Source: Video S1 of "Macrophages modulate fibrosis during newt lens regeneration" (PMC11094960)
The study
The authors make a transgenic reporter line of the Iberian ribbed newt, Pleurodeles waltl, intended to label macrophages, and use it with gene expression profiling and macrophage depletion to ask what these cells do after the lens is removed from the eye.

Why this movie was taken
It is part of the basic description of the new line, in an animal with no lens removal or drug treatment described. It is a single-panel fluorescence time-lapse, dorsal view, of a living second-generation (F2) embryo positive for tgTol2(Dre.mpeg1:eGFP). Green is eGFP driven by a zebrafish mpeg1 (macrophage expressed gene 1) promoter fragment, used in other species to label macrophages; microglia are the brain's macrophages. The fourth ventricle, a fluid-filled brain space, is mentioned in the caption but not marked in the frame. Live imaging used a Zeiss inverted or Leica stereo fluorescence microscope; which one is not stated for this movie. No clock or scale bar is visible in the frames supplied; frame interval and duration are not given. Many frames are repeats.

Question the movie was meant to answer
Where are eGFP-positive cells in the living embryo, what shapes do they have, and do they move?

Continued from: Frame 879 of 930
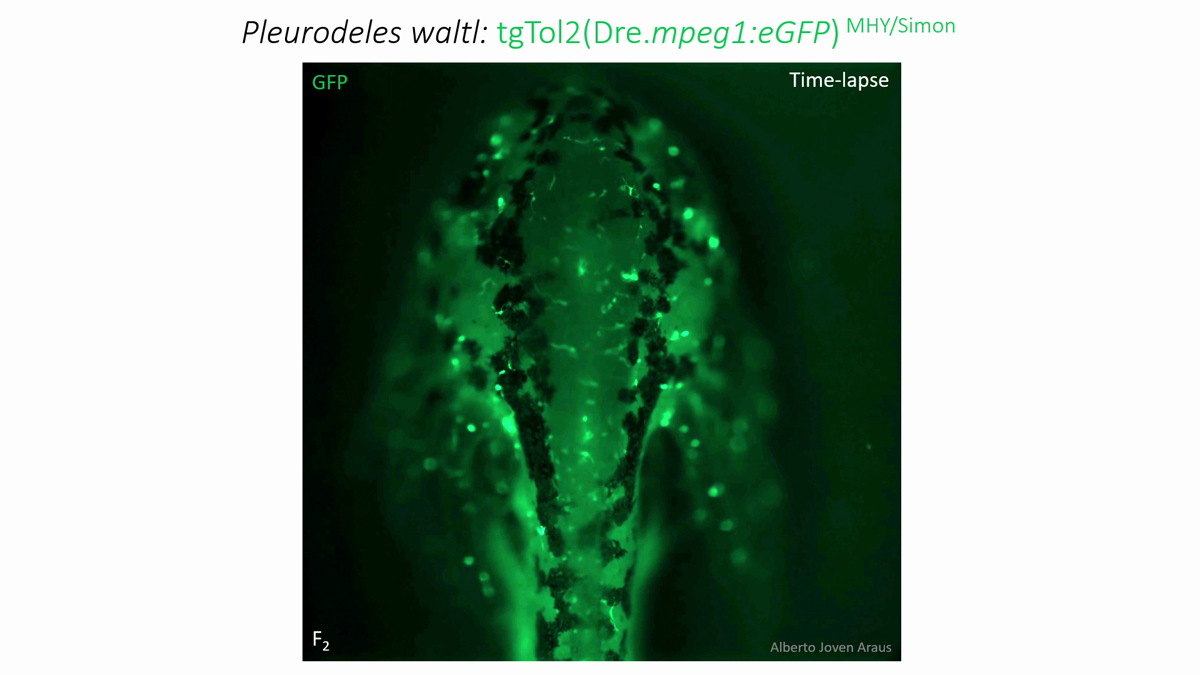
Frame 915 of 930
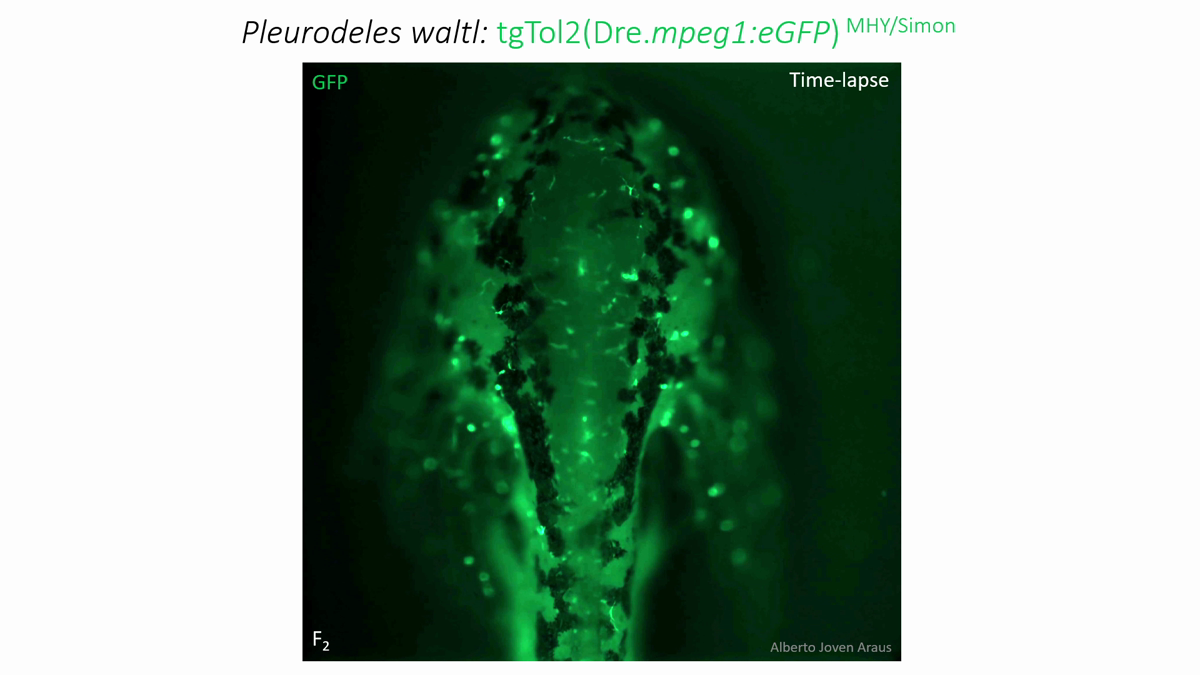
The travelling mpeg1:eGFP cell separates from the tip of the crosswise cell and moves headward once more. It covers about three body lengths, first quickly, then slowing to a halt in the open space ahead of that cell. It parts as a clean, compact spot and the crosswise cell is left with its earlier outline, so the meeting did not lead to lasting adhesion, engulfment or fusion. At the very end the images stop changing, so the last few frames say nothing about how long the cell stays.

A speck outside the embryo drifts tailward in the medium while the cell goes headward, so the cell is not carried by the water outside. Tailward flow over the skin is known in frog embryos, whose ciliated skin cells drive it (PMC7616087); whether cilia cause it here is a guess. Fluid inside the ventricle could still run the other way.

The hindbrain cluster and gill-region cells, including the ring-like ones, hold their sites. The crosswise cells keep their bends, as might resident young microglia. One wanderer among many residents is the pattern at baseline.

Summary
The mpeg1 promoter fragment marks scattered single cells, probably macrophages, throughout the head of this uninjured embryo. Most behave as residents: the thin, bent cells lying crosswise over the brain and the rounded cells beside the head and in the gill region keep their sites from frame 1 to 915. A few residents change shape in place. One crosswise cell swings its midline end by about a body length around frames 85–105, and a bright, lobed cell at the pigment band slowly slims, then opens into two arms between frames 743 and 777.

One compact cell does the travelling, and it can be followed almost throughout. It comes away from the end of a crosswise cell by about frame 30 and glides tailward along the hindbrain midline. It crosses two residents without stopping, slows from about frame 280, and rests in a cluster of bright cells near frame 500. It then turns, runs headward about twenty body lengths between frames 627 and 729, turns again near frame 751, and returns tailward. It meets the tip of another crosswise cell near frame 870–885, parts from it, and halts by about frame 910. Whether it crawls or is carried in fourth-ventricle fluid is not settled. The stretched start, the sidestep round a resident and the halt at the cluster favour crawling. The smooth arcs, crossings without a pause and a peak pace like that of particles drifting outside favour carriage.

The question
The movie answers most of it. Location in plan view is clear: positive cells lie over the brain and hindbrain midline, at the sides of the head and in the gill region (frame 1). Depth is not resolved, so brain, meninges, skin and ventricle cannot be separated, and microglial identity is unproven. Shapes are broadly clear: thin, bent or short-branched over the brain, compact over the hindbrain, rounded or ring-like near the gills, though defocus rounds some outlines. Do they move? One cell clearly does, over some sixty body lengths of path, while the rest show no net displacement and a few remodel in place. Absolute speed cannot be given without a time base or scale, but the traveller's pace varies from near rest to about a body length every three or four frames.

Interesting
First, many thin cells over the brain share a crosswise orientation. They may follow capillaries, axon tracts or hindbrain segment boundaries. I am confident of the orientation, but not of its cause. Confocal stacks with vessel, axon and microglial markers would test it.

Second, a single cell goes out, stops at a cluster, comes back and turns twice more. It could be a macrophage patrolling the ventricle roof or surface, or a cell riding a slow loop of fluid. Fluid in the tadpole fourth ventricle moves at roughly 10–30 µm/s in looping patterns (PMC7731788, PMC3350447), while macrophages in zebrafish crawl at about 2 µm/min (PMC8115330), so the frame interval alone might decide. Confidence is high for the path, low for the cause. Timed volumetric tracking with ventricular tracer beads would separate crawling from flow, and a cell-death dye would show whether the cluster marks debris.

Third, some gill-region cells look ring-like, and these rounded cells stay put. A large phagocytic vacuole could exclude eGFP, but defocus gives similar rings, and particles drifting across them change their texture for a few frames, so confidence is low. High-resolution imaging with lysosomal and vessel labels would test engulfment and whether the cells are lodged in tissue or attached to vessel walls.

